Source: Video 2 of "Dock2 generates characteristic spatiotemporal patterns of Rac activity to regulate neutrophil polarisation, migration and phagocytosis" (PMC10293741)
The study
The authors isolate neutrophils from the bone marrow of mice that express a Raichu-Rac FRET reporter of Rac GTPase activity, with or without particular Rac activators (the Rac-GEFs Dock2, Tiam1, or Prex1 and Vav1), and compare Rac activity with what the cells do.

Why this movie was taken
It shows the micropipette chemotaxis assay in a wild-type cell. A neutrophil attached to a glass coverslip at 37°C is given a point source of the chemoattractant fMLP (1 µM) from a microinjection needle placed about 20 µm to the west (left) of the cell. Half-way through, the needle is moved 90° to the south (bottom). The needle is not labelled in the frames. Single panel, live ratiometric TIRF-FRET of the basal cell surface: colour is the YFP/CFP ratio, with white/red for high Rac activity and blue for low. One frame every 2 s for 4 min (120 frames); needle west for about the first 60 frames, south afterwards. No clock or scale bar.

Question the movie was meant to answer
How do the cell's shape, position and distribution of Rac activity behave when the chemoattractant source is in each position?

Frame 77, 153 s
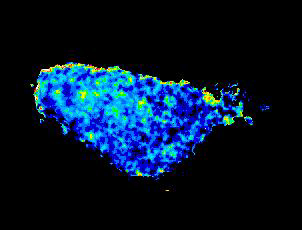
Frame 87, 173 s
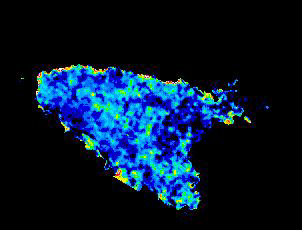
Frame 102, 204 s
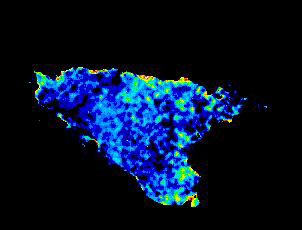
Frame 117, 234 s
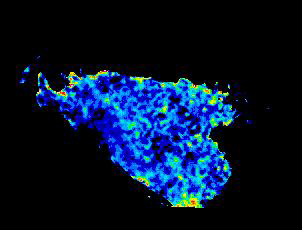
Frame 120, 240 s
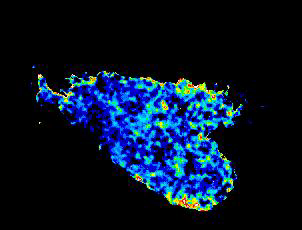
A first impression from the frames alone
One compact Rac-high punctum persists for about 70 s and drifts rearward. Seen: a tiny high-ratio spot can be followed through the sampled frames from about 163 s (clearly from 171 s) to 234 s, staying about the same size while the surrounding membrane fades. It drifts smoothly away from the first source by about a tenth of the starting cell length. The notes treat interior grain as possible noise, but noise would not persist and a hot pixel or glass-bound particle would not drift. Inference: this could be a long-lived signalling or adhesion structure (podosome-like site, endocytic or granule-associated Rac, phagocytosed particle) carried with the cortex or cytoplasm. A bright reporter aggregate with abnormal FRET is the main alternative.

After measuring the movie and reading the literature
One long-lived Rac-ratio speck drifts inside turning neutrophil
In one neutrophil that is abandoning its old front, a single diffraction-sized speck of high Rac-reporter ratio can be followed for about 75-80 seconds while it drifts about 1.3 micrometres, but the published ratio-only movie cannot say whether it is Rac signalling, a small particle or a clump of reporter.

The deciding test, whether the speck is bright in YFP, dim in CFP or truly changed in FRET, cannot be run because only the coloured ratio is published; and the test of whether it is carried with the cell came out against that idea. What remains is one spot in the one micropipette cell available.

When the fMLP needle is moved, this neutrophil slowly gives up its western front and pushes out a southern one. In the fading western half one compact speck stays high in Rac-reporter ratio. An automatic tracker follows it in all 42 frames 79-120, about 80 s, clearly to 117; the next-longest of hundreds of spots lasts 15-24. It glides 17.7 px, about a tenth of the starting cell length, with no step over 1.5 px, is unresolved (about 0.3 um by the Fig 5B bar), and keeps its contrast while the cell average falls.

The obvious objection is grain. The movie carries what looks like a five-frame running average that I did not find in the Methods passages read, so any noise speck seems to last about 10 s. Noise simulated that way never exceeded 22 frames, and sampling every fifth frame still gives eight in a row. The track holds over two thresholds and four step limits but breaks at a strict threshold, because the speck flickers. It is not a camera pixel or dirt, since the western rim and tail remnants hardly shift.

What moves it is unknown. Its net drift points the same way as the footprint shift, but the two do not match over time, and 0 of 14 other tracks in the old half share its velocity, a weak test because most grain may be noise. A glass-anchored podosome is unlikely: WASP puncta in HL-60 neutrophil-like cells stay put and last about 11-14 s. A slow docked granule is ordinary in neutrophil TIRF, and 17 nm/s fits it, but a reporter clump, an autofluorescent granule or a CFP-poor patch would look the same.

No match appears in the wild-type or Dock2-null cells of Video 1, where planted spots are recovered; the Prex1/Vav1-null cell and Video 3 are insensitive. The paper does not mention the speck; Fig 5B shows at most an unmarked green dot. Searches found no matching report. The observation is true; as a Rac-active site it has about 0.15 probability, and separate CFP and YFP movies would settle it.

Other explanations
1. Genuine local Rac activation on an endosome, granule or cortical site (0.2). For: steady contrast for 75-80 s with flicker while the cell mean falls. Against: 1 spot in 1 cell; no CFP or YFP channel. 
2. Substrate-anchored podosome or WASP-type adhesion (0.05). Against: WASP puncta in HL-60 neutrophil-like cells are stationary on glass and live about 11-14 s on average; they flow rearward only when integrin adhesion is removed (PMC8719638).
3. Grain linked by chance (0.04). For: breaks at threshold 1.2. Against: simulated noise reaches at most 22 frames against 42; position continuous.
4. Hot pixel, glass dirt or stage drift (0.03). Against: the spot moves while rim and tail hardly shift.
5. CFP-poor dim patch or CFP/YFP misregistration (0.08). For: the northern rim stays red throughout, so edges are affected. Against: no dipole, round moving spot; a moving CFP-poor patch is not excluded.

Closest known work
Nearest: PMC9492659 (opened), TIRF of LAMP3 granules in mouse neutrophils with a restricted-motility class below about 0.1 um/s. Same: small slow basal objects in primary neutrophils. Differs: no Rac readout, no turning. 
PMC8719638 (opened): WASP puncta by TIRF in HL-60 cells. Same: small ventral puncta. Differs: stationary, mean life about 11-14 s, WASP not Rac ratio. 
PMC10703174 (opened): same group and Rac-FRET TIRF assay, Tiam1; passages read report mean activity and short-lived focal complexes, no tracked Rac punctum. 
PMC10553818 (opened): Rac reporter in turning HL-60 cells; passages read concern front activity and turning. 
PMC6926487 (not opened, abstract only): WASP restricts active Rac in Dictyostelium.
Left as new: only that one such object carries a high Rac-FRET ratio in one turning cell. Searches 21-24, 27-29, 32-33 found no report of this.

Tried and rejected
Carriage with the cell body: came out against (no window-by-window match, 0 of 14 neighbours share the velocity). Origin in the speck at (83,94), frames 75-78: rejected, needs a 7 px hop. Noise: rejected after simulating the ~5-frame average, though the track breaks at threshold 1.2. Misregistration dipole: none. Stage drift: rejected by near-still rim and tail. Texture flow: untestable, correlation 0.09 and flat. Repeats in Videos 1 and 3: none, checked with planted spots. CFP/YFP test: impossible, only the ratio is published. Fig 5B stills resemble movie frames around 20 s earlier than labelled (by eye), so absolute times may be off.

